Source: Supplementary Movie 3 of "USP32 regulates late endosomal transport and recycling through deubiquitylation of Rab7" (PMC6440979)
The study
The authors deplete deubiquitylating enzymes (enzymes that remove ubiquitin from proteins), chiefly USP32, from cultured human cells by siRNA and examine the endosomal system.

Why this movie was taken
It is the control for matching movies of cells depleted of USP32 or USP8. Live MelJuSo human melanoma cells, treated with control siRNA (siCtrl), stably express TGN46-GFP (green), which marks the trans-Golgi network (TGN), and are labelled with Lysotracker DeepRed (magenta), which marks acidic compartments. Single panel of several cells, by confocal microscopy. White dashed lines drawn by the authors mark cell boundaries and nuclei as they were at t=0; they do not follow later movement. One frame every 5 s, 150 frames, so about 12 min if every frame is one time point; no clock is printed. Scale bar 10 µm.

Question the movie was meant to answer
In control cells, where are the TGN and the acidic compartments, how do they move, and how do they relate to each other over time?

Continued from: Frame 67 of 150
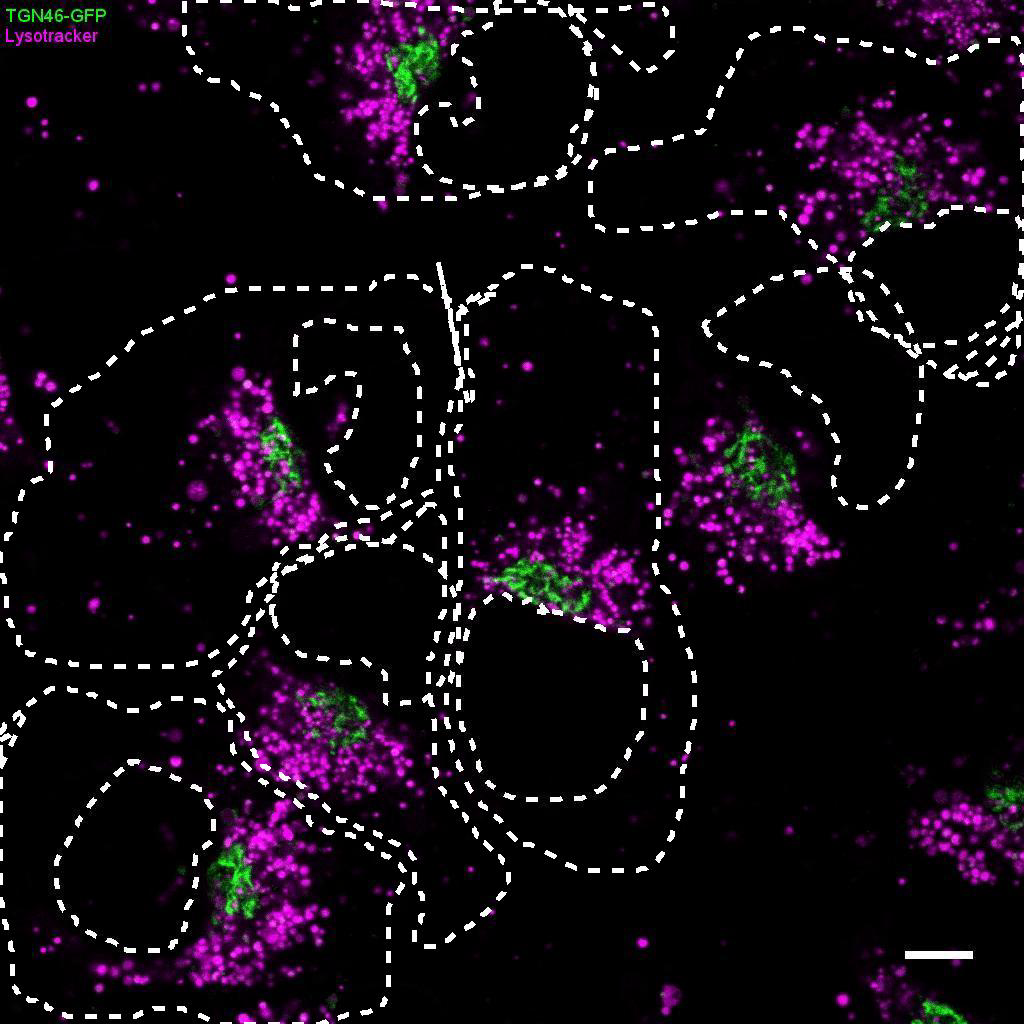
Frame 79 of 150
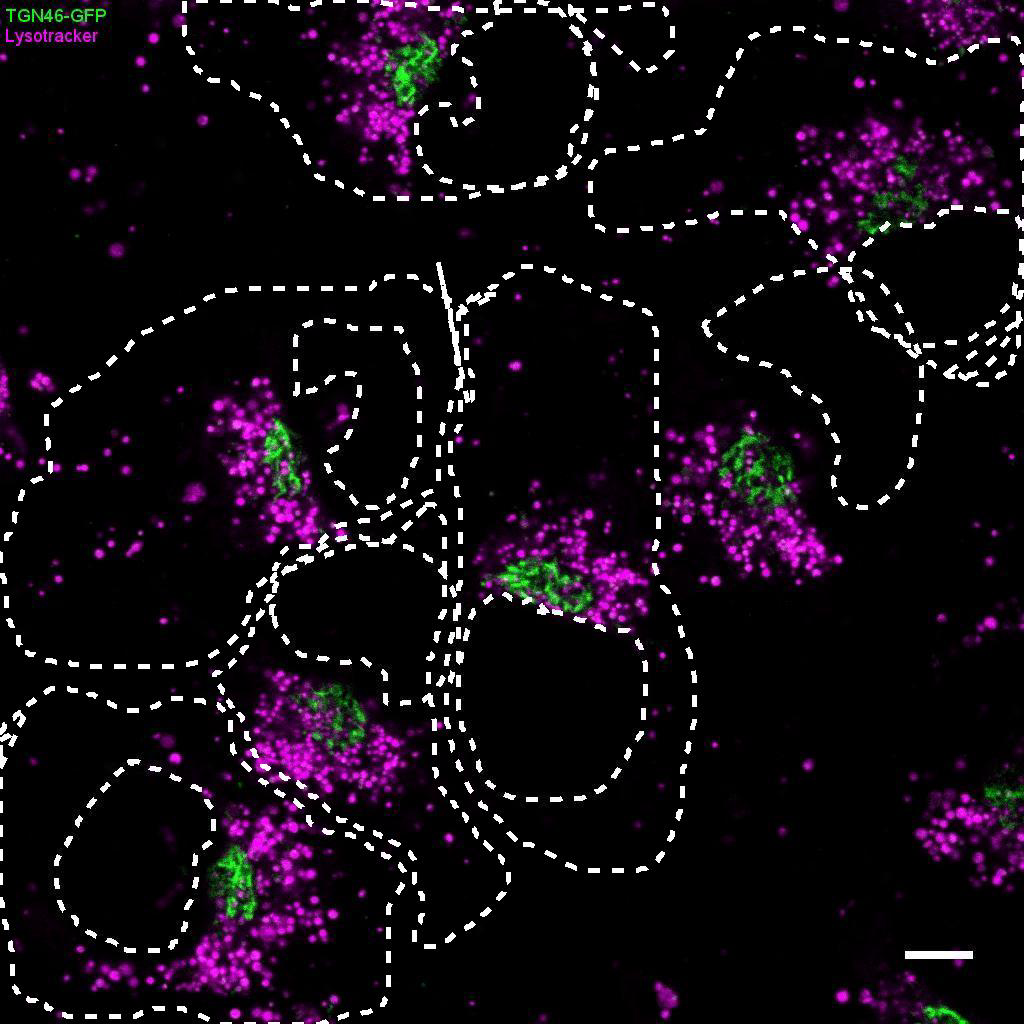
The acidic compartments keep moving without getting far. In the central cell, a large vesicle far from the cloud, if it is the same one throughout, jumps about 3 µm sideways within 10 s, then shifts back and forth within a few micrometres for the remaining 50 s. It dims and brightens on the way, probably moving axially through the thin optical section. Reversals like these fit alternating dynein and kinesin engagement, or a loose tether, better than a sustained run in either direction. They also mean that some earlier "departures" may have been vesicles leaving focus.

The large left cell swaps one scattered peripheral set for another, including a short row, while its large, dim vesicle hardly moves. That strengthens the case that it is tethered.

Faint TGN46-GFP bodies appear briefly beside the central cloud and near the right-of-centre TGN. That network's mesh remodels, yet every TGN remains compact and juxtanuclear, with its surrounding vesicle cloud retained.

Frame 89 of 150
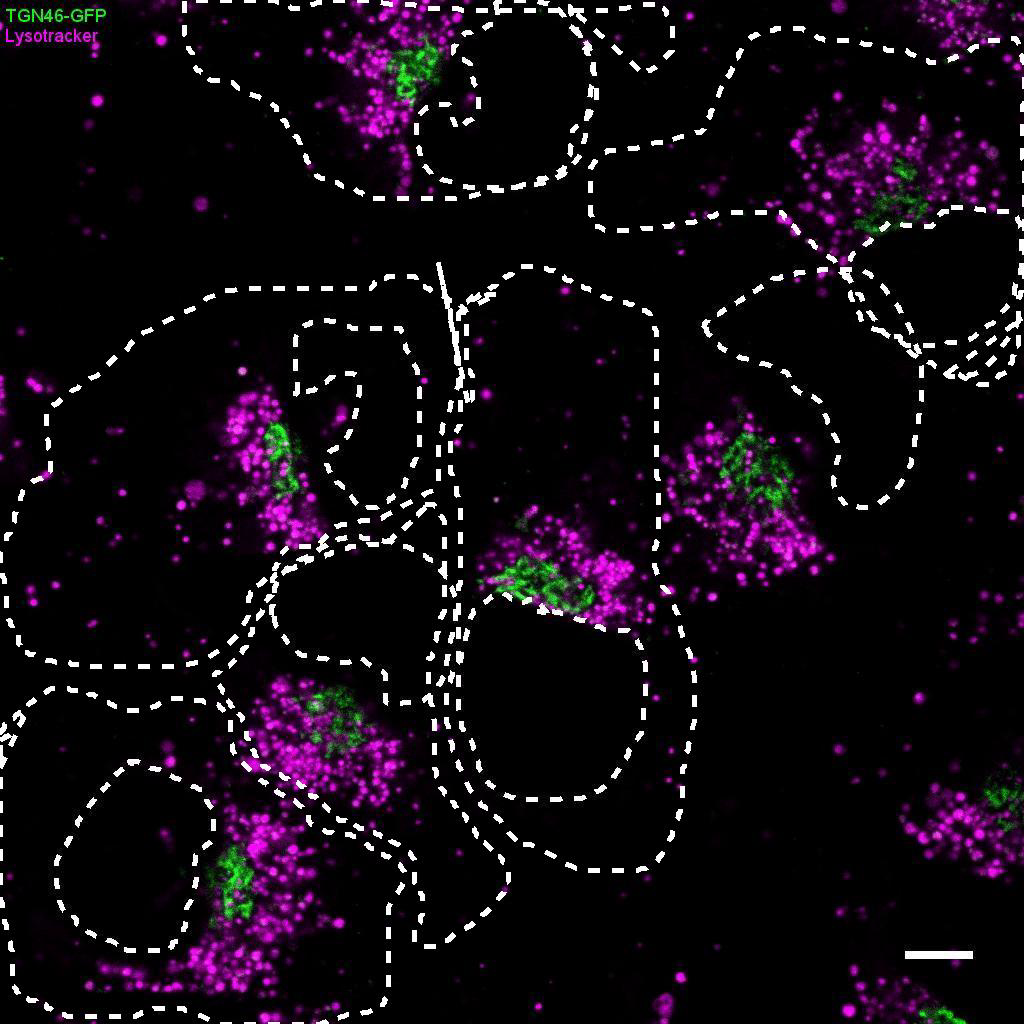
The central cell shows how an acidic vesicle alternates between travel and arrest. The large vesicle far from its cloud, if it is the same one, covers about 6 µm over the first 30 s, fast at the start and again near the end, then parks for the last 15-20 s. Its path is oblique and brings it about 4 µm closer to the nucleus. This exceeds its earlier back-and-forth jitter and fits motor runs ending in tethering or renewed motor opposition, with dynein plausible for the inward gain, though neither motor is labelled.

At the same cell's cloud edge, a faint rounded TGN46-GFP body appears within 10 s and then stays put for about 40 s, with acidic vesicles against its outer face and a small pale spot a few micrometres away that also barely moves. Some extra-Golgi TGN46 structures therefore persist; they could be docked endosomes or endolysosomes, with autofluorescence still possible.

The large left cell loses its short vesicle row and gains other scattered vesicles, while its bulky dim vesicle stays put. TGNs and clouds remain juxtanuclear.

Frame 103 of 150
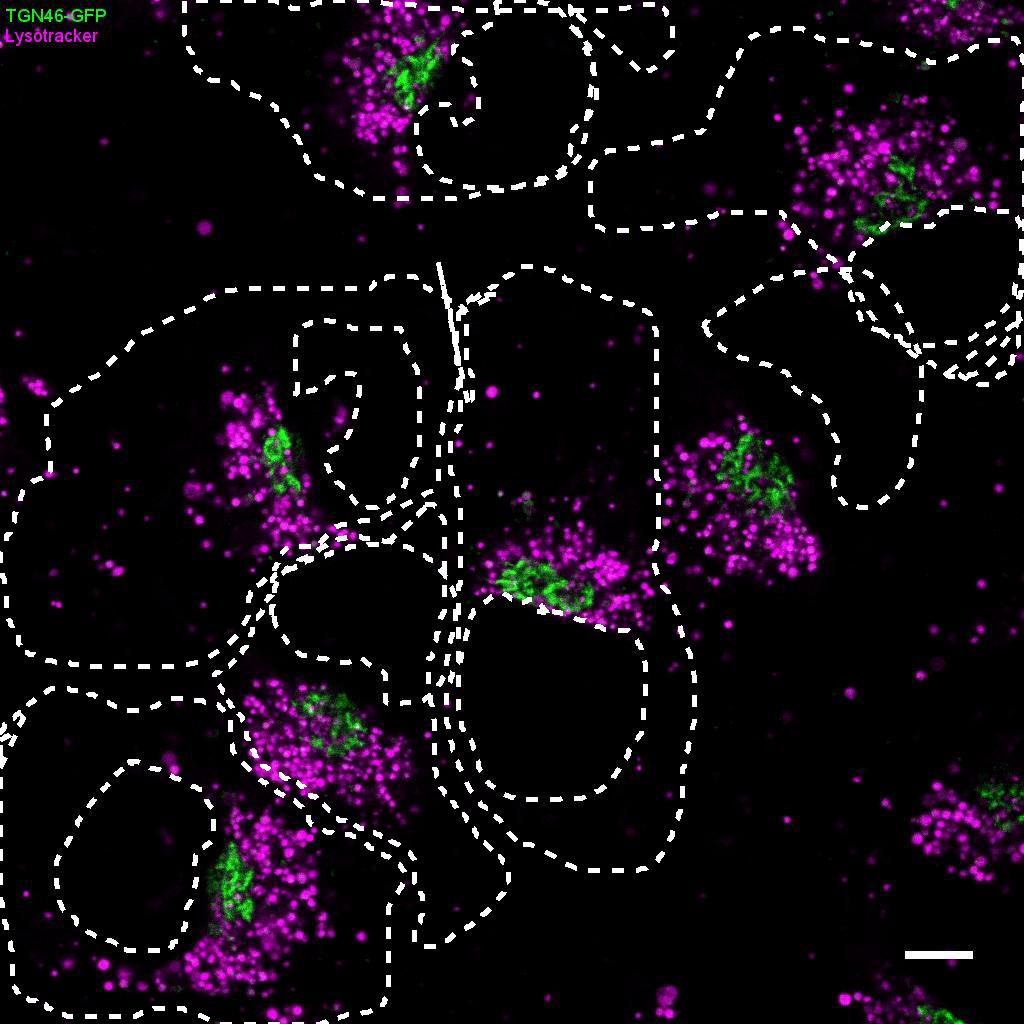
The central cell keeps a small cluster of organelles docked outside its cloud. The TGN46-GFP body holds its place, and acidic vesicles stay against its outer face. About 45 s into the interval, the vesicle touching the body there becomes pale, with more GFP relative to Lysotracker signal, and it remains so to the end. It could have gained TGN46, or a different, dual-labelled organelle could have moved in. The small pale spot nearby stays about 4-5 µm from the body, so at least two such organelles lie there together. From other work such contacts can precede endosome fusion or exchange, but the structures stay distinguishable here, so neither fusion nor cargo transfer is shown, and pigment autofluorescence is still possible.

The same cell's large, distant acidic vesicle wanders within about 3 µm and the large left cell's bulky dim one hardly moves, so prolonged arrest is normal even far from the cloud. The lower middle cell extends the flank of its cloud facing the central cell by about 2 µm, so cloud edges are elastic.

TGN46 membranes in the large left and central cells show clearer loops, probably fine remodelling or slight refocusing; every network remains juxtanuclear.

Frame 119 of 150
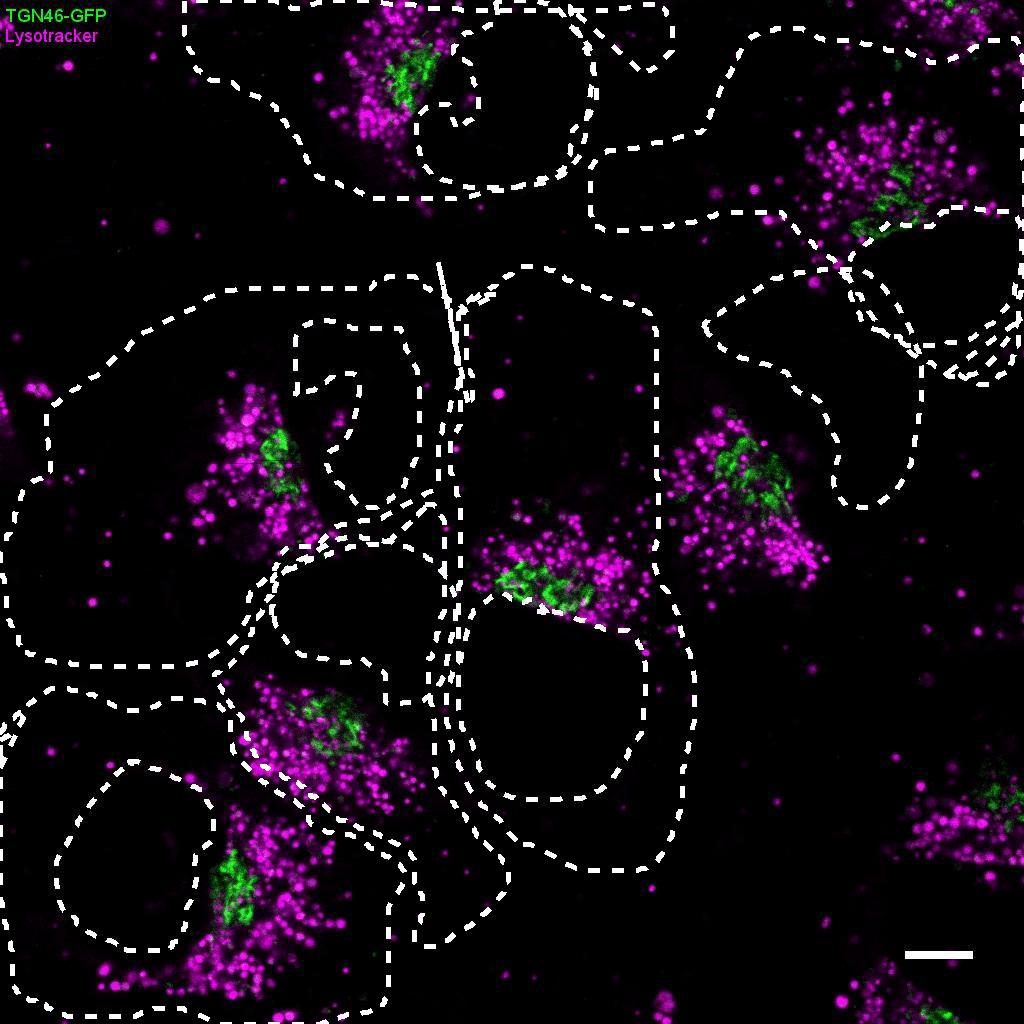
The central cell's contact between its docked TGN46-GFP body and a pale, dual-labelled spot comes apart without a visible merger. Within 5 s a pale spot lies on the nuclear side of the body instead of its outer side, and the pair stays together for about 30 s. They then lie 3 µm apart, briefly approach again, and separate for good: the body moves outward until it is about 7 µm away and is lost 5 s later, while the pale spot stays at the cloud edge beside acidic vesicles to the end. If these are the same structures, the contact was reversible, with the body probably taken outward by a kinesin while the spot stayed tethered. Fusion or cargo transfer outside the optical section is not excluded.

The large left cell's acidic vesicles spread into the gap between the cloud and its bulky dim vesicle, which stays put, while the top cell loses a short tail beside its nucleus. Opposite changes in neighbouring cells again suggest local motor balance, not a common signal. The central cell's large distant vesicle shifts only about 1 µm. TGN46 loops reshape slightly, but every network remains juxtanuclear.

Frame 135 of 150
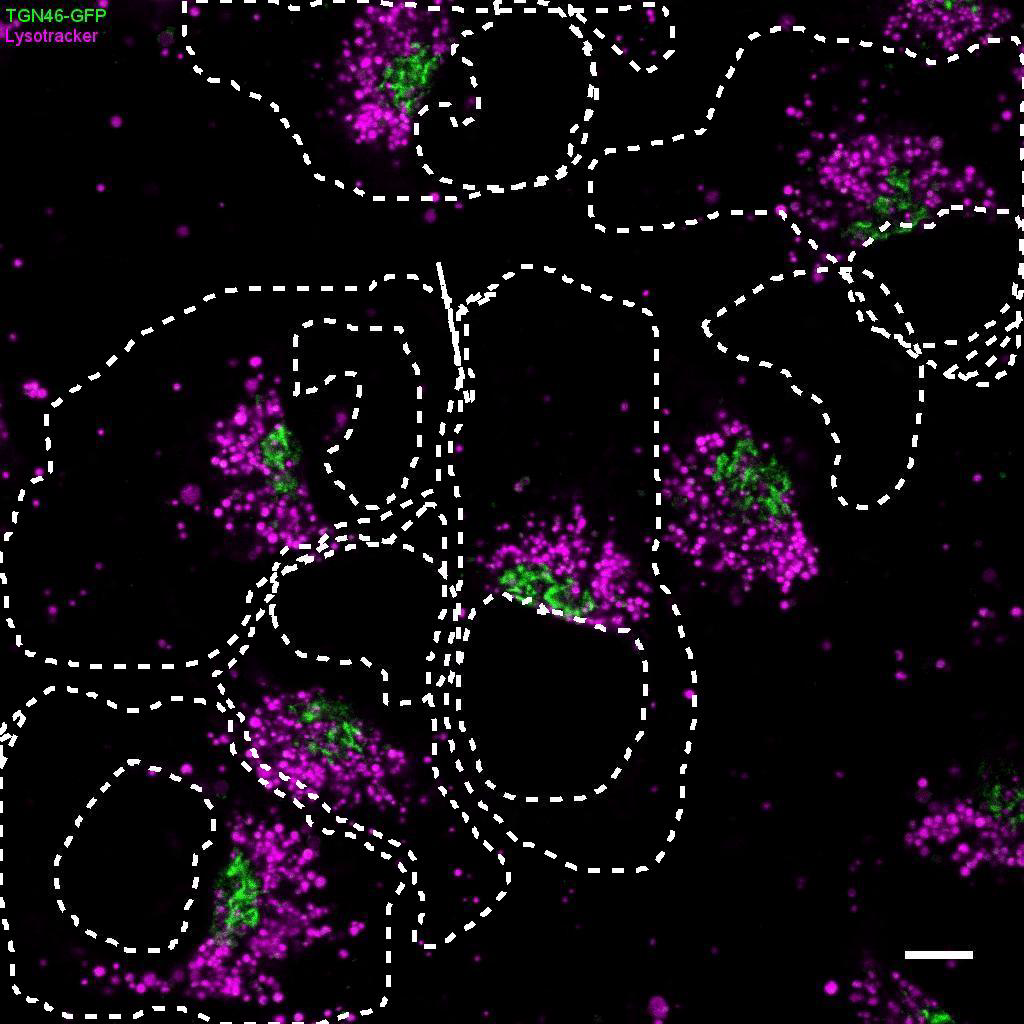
The central cell's two long-parked organelles both move off. The large distant acidic vesicle holds for 15 s, is invisible for about 20 s, then reappears within 3 µm of its old place, so it probably left the optical section. If it is the same one, it then moves obliquely outward to 5 µm from its parking place, with small steps back, and is out of view again in the last frame. Short, reversing steps suggest intermittent motor engagement, or release from a tether.

In the same cell, the pale spot with both signals stays docked at the cloud edge for about 55 s beside acidic vesicles, then moves some 5 µm away from the nucleus within 10-15 s, and a matching mottled body stays there for the last 10-15 s. That hold and run repeats what an earlier dual-labelled body did; autofluorescence remains possible.

The large left cell's earlier outward spread partly reverses, with somewhat fewer acidic vesicles between the cloud and the bulky dim vesicle, which again hardly moves. The upper-right cell's cloud draws in its outer edge by only 1-2 µm. Inward dynein transport is plausible for both, though focus contributes. Every TGN stays juxtanuclear.

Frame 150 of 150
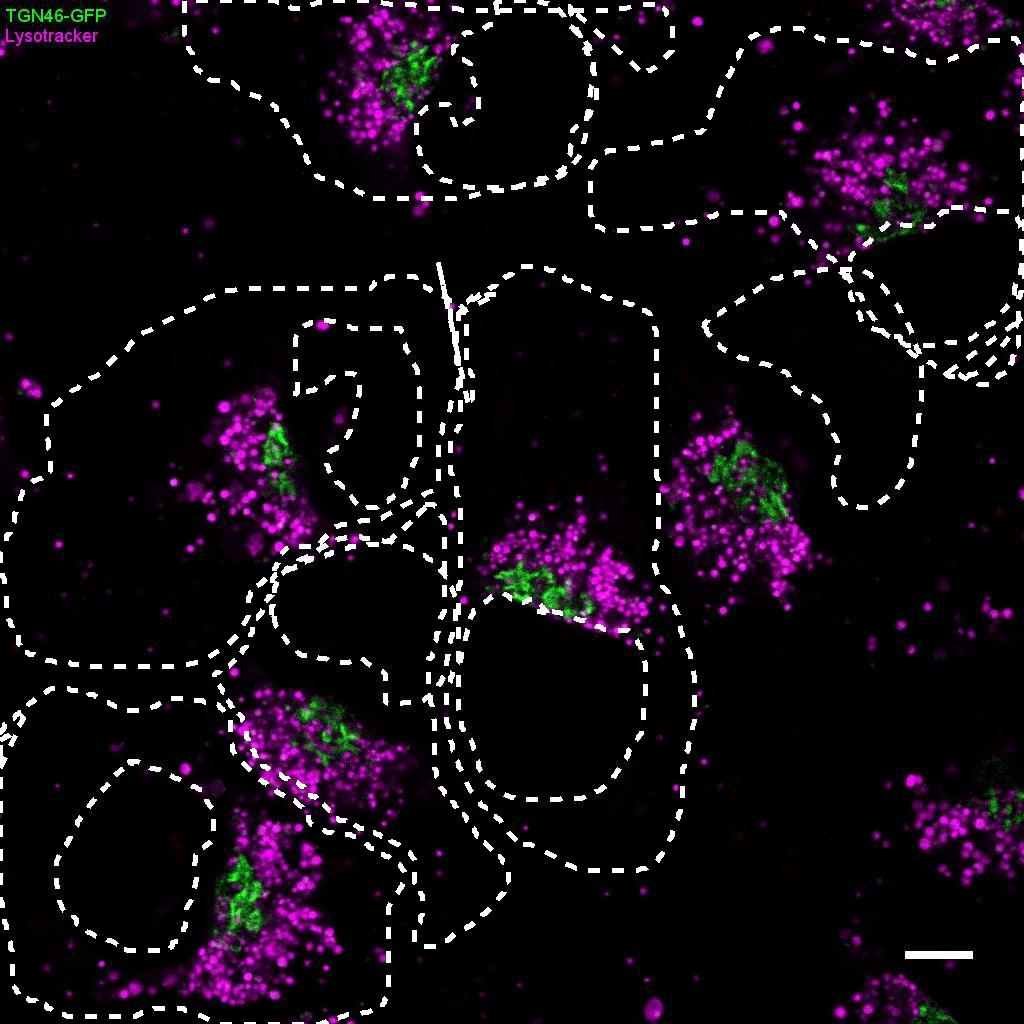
The central cell shows an acidic vesicle reversing direction far from its cloud. If it is the long-parked large vesicle back in focus, it starts near its last position, about 20 µm from the cloud, runs about 9 µm outward within 15 s, returns roughly 7 µm over 20 s, then moves 6 µm outward again before vanishing in the last 15 s. Its positions fall within about 1 µm of one line, which fits dynein and kinesin alternating on a single microtubule track. The dual-labelled body does not stay docked either: a matching pale spot first lies 3-4 µm nearer the cloud, then travels almost 10 µm outward over about 45 s before it is lost. The cell's periphery ends nearly empty of bright acidic vesicles, without a matching loss elsewhere in the field, so net inward transport or a local focus change is likely.

The large left cell draws in the upper end of its cloud by 2-4 µm, while small vesicles regather near the nearly stationary bulky one.

Every TGN ends compact and juxtanuclear, largely distinct from the acidic vesicles. The control baseline is thus a persistent perinuclear cloud with continual local exchange, and no resolved TGN-lysosome fusion.

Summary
Each melanoma cell keeps its TGN and most of its acidic late endosomes and lysosomes together beside the nucleus. Opposing dynein and kinesin motors, plus tethers, probably maintain this arrangement, though none is labelled. TGN46 marks a compact, reticular network inside or against a cloud of acidic vesicles throughout the roughly 12 min. Vesicles exchange between the cloud and sparse periphery without a shared rhythm. In the central cell, a vesicle file projects from the cloud at 40 s and collapses within 5 s; its thinned periphery refills by 2.3 min. A vesicle runs 7 µm inward in 5 s and parks at about 3.6 min. A faint dual-labelled body leaves its cloud around 5 min. A large distant vesicle alternates between parking, hops and, after 11 min, a shuttle along one line; that cell's periphery ends nearly empty. Network loops remodel gradually. TGNs and clouds also shift together by roughly 1–6 µm, largely in a similar direction, so stage drift or cell movement contributes. TGN46-GFP dims, probably by bleaching, so faint bodies are harder to see late.

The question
The movie answers where the organelles are clearly, and their motion and relationship partly. The TGN is compact and juxtanuclear; acidic vesicles surround and interdigitate with it, overlapping little more than chance neighbours would (frames 1, 29, 67, 103 and 150). TGNs remodel slowly, while vesicles pause, run and reverse, most visibly in the periphery (frames 20–29, 43–46, 79–89 and 127–147). Contacts range from brief to lasting: one pair separates (frames 103–117), while a row of acidic vesicles stays in a gap of the right-of-centre TGN for over 5 min. Five-second sampling and one thin optical section leave many identities and departures uncertain. Pale bodies may carry both signals, but no fusion or cargo transfer is resolved. In the matching movie of USP32-depleted cells, many enlarged acidic vesicles carry TGN46-GFP, which makes the separation here meaningful, although display settings may differ.

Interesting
First, the right-of-centre cell's TGN and cloud shift together by 5–6 µm, more than most neighbours, with acidic vesicles still lodged in the mesh. They may be coupled through a shared microtubule hub or ER tethers, or carried by whole-cell movement. The shift is fairly certain, its cause is not. Labelling centrosome and nucleus, with fixed fiducials and brief nocodazole, would separate these.

Second, faint bodies with TGN46-GFP and Lysotracker signal park at cloud edges for up to several minutes and then run outward, and one touches a second body and separates. They could be endosomes or endolysosomes making reversible contacts. The movements are fairly certain, the identity is not, because pigment autofluorescence could mimic both labels. GFP-negative cells, spectral imaging, LAMP1 and Rab7 labels, and fast volumetric imaging would test it.

Third, the large left cell's bulky, dim acidic vesicle stays within about 3 µm for the whole movie while smaller ones reshuffle. Enlarging lysosomes slows diffusion but not motor-driven runs [PMC3908945], so tethering or few engaged motors is more likely than drag alone. Arrest is moderately certain, its cause is not. Three-dimensional tracking by size, ER-contact imaging and RNF26 depletion could distinguish them.

